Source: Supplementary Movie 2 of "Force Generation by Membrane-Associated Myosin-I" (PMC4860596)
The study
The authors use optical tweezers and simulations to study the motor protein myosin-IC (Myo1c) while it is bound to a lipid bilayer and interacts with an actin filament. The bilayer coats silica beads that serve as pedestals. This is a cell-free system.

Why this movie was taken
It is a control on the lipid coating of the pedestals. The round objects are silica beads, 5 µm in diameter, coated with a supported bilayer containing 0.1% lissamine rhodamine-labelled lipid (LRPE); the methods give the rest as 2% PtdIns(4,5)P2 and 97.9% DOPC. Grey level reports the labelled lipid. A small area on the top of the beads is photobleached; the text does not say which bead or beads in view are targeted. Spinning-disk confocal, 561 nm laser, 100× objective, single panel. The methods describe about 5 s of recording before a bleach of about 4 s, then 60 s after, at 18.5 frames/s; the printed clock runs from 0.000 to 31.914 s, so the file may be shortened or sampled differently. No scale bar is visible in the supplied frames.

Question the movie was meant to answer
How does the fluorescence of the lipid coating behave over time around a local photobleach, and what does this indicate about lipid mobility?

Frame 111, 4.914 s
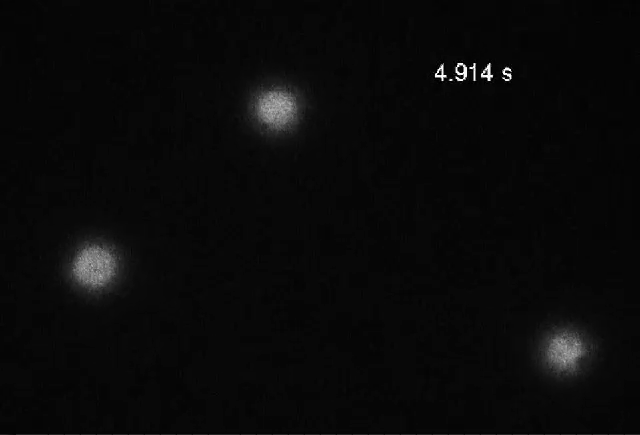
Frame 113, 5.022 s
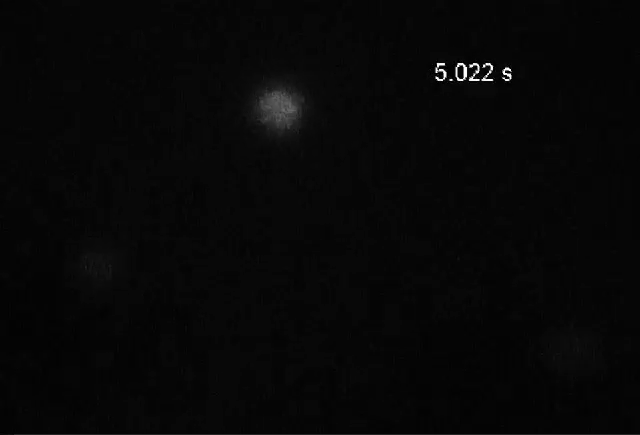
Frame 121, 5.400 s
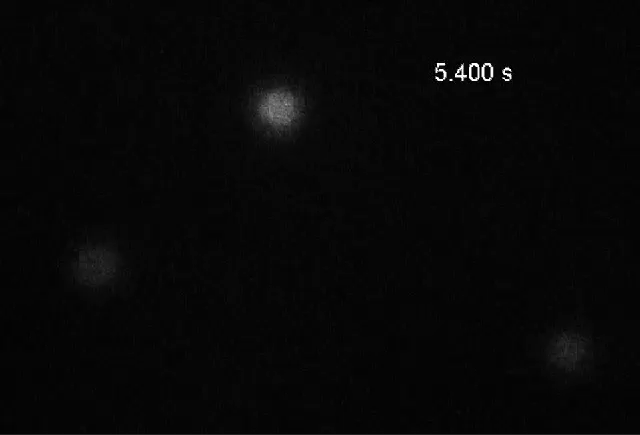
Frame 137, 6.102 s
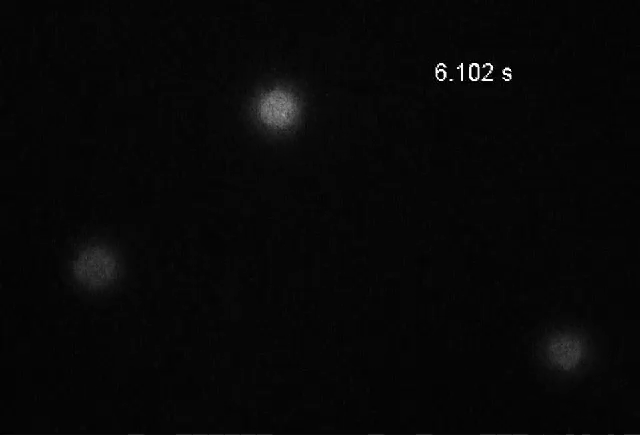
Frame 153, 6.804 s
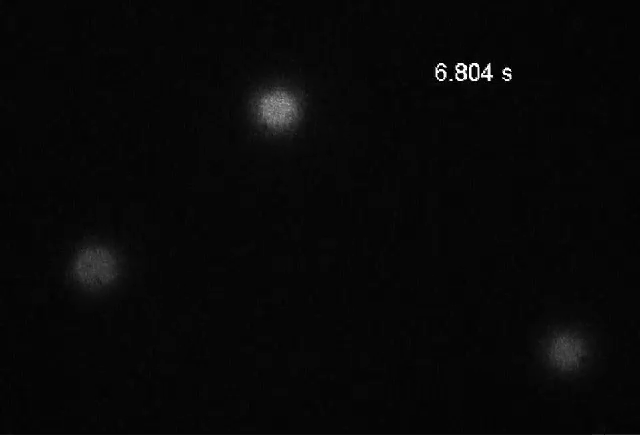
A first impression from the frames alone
No bright ring of unbleached lipid is evident around the darkened caps, although most of the signal later returns. Before the bleach, each disc has a soft halo. If that halo is out-of-focus light from the flanks, an unbleached flank pool should remain as a ring brighter than the 5-6% disc at 5.022 s. By eye, disc and halo go dark together and then brighten together, yet the discs later reach about 70%. Three readings follow. The halo may be blur of the cap itself. The reservoir may lie too deep to register in this plane. Or part of the return may be dye leaving a reversible dark state, with no transport. The movie's claim of lipid mobility rests on this unseen reservoir, so the halo is the best internal test of it. The contact sheets are too dim at this moment for certainty.

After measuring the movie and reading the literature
Darkened beads keep only a faint side glow
In three lipid-coated beads no bright ring of spared dye appears after the tops are bleached; the blurred edge keeps a slightly larger share of its light than the centre (clear on two of the three), and the movie cannot settle how much of the later recovery is lipid flowing in and how much is dye switching back on.

The controls that would decide the cause of recovery, a wholly bleached bead, a gel-phase bead or an equatorial view, are not in this paper's movies. One substitute was run: if lipid mixes, the bleached side's larger deficit should even out, and if dye recovers in place it may not. The answer changes with sub-pixel image shift, and at the best late registration the top bead's inner disc speaks against mixing (1.23 early, 1.22 late). That line of evidence is undecided and is not used.

What is seen is simpler. When the bead tops are bleached, no bright ring of spared lipid appears on 3 of 3 beads. A ring of 5% of the original halo would have stood out on the 2 deep beads, less so on the half-bleached one. The statement that disc and halo go dark together is only roughly right. The halo keeps 1.20, 1.46 and 2.08 times the fraction kept by the disc; the interval excludes equality on 2 of 3, and the ratio returns to 0.99-1.02 by the end. The excess is tiny, about two grey levels on the deep beads, in compressed video.

The missing ring has an ordinary explanation. The focus is near the bead tops, where the Movie 1 stack shows discs rather than rings. A blur model fitted to both movies assigns 15-20% of halo light to membrane beyond 60 degrees from the pole. The halo is mostly blurred cap and shoulder, and the lower membrane hardly registers.

Whether lipid flow supplies most of the return is inferred. For it, diffusion with D of about 0.7-2 um2/s and about 70% of the dye remaining agrees with the deep beads' plateau, but the pool was fitted to the same curves. Published gel-phase rhodamine bilayers on silica do not recover (PMC9555145), under another bleach and buffer. Against it, pure diffusion misses the 2 deep beads, predicts two to three times too much early halo, and is improved by a returning-dye term on 3 of 3 beads. That term differs greatly between beads and could absorb errors in blur, bleach shape or codec. I put transport as the larger part at 60% and large reactivation at 30%.

The paper uses the movie as a qualitative check of fluidity. The supplement text, its movie legends, Figs 1 and 2 and Supplementary Fig. 4 contain no lipid recovery plot. No other movie opened has a bleach. What remains is a small methods caution for these three beads: the halo around a bead cap is a poor monitor of the reservoir.

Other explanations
(1) Dye leaving a dark state supplies much of the return. For: a returning term improves the fit on 3 of 3 beads at all four display gammas, with best f 0.8, tau 0.6-1.2 s on 2 of 3; the halo is darker than pure diffusion predicts; one registration keeps the top bead's left/right deficit ratio constant. Against: f is only about 0.2, tau about 0.3-0.6 s on the top bead, though dose dependence could explain this; the extra parameters can absorb error in blur, bleach shape or codec; rhodamine-DPPC on 3 um silica shows no recovery in 10 min after a 1-2 s bleach (PMC9555145), but bleach and buffer differ. 30% as a large part.
(2) The bleach reached the shoulders, leaving a pool near and below the equator. Free fits give low dye to about 45 degrees, partial at 60-75 and near full from 90 on the deep beads; the paper says 'small area', which does not favour this. Compatible with transport; 60%, inferred.
(3) Display gamma, black level or codec distorting the weak halo. Gamma 0.8-1.6 did not remove the misfit on the deep beads; clipping and codec ghosts were not separately excluded. 20% as the main cause of the deep-bead misfit.
(4) Image shift making the side asymmetry. Partly true: a shift of about 0.5-0.8 px persists. It does not explain the top bead's inner right/left difference, 0.598/0.455, but it prevents use of the asymmetry's decay.

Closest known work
Nearest: PMC9555145 (opened, passages): local FRAP of rhodamine-lipid bilayers on 3 um silica; DOPC recovers (quoted half-time 7.00 +/- 0.24 s), gel DPPC does not. Same: bead-supported bilayer, rhodamine lipid, a gel control. Differs: shorter bleach, other buffer; no halo test in the passages read. Left as new: only the halo/disc comparison with a blur calibration for this movie. PMC11957375 (opened, passages): single-lipid D median 2.1 um2/s on colloids, above or at the top of our fitted 0.7-2. PMC11155251 (opened, passages): equatorial FRAP on microspheres, mobile fraction near 0.9; other dye. PMC2667670 (opened, passages): wholly bleached and fixed red algae still recover by photophysics; same control logic, other fluorophore. PMC11220796 (opened; no FRAP passage found). PMC4169462 (search abstract only): photoswitching as a FRAP artefact in fluorescent proteins.

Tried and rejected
Left/right deficit ratio as a test of mixing: undecided, changes with shifts of 0.3-0.4 px, e.g. top-bead late halo ratio 1.81, 1.23 or 0.77 at shifts 0.5, 0.8 and 1.2 px; so the earlier use of asymmetry decay as evidence for transport is dropped. Gaussian-spot bleach with halo predicted from the disc fit: poor, halo 0.59-0.86 at frame 113. Single exponential: first residuals -0.06 to -0.09. Flat cap and free initial pattern, pure diffusion: better, not to noise on the 2 deep beads. Removing the blur pedestal or changing gamma: misfit remains. Background annulus 50-65 px: right-bead ratio 2.08 to 2.37, little change elsewhere. Repeated kept frames: none. Deficit SVD: one mode dominates, so spatial information is weak. Frame-113 shift fits on the deep beads (2.25-2.5 px) are unreliable. S1 beads are partly saturated and its step size does not map simply to frames, so z was fitted, not assumed.

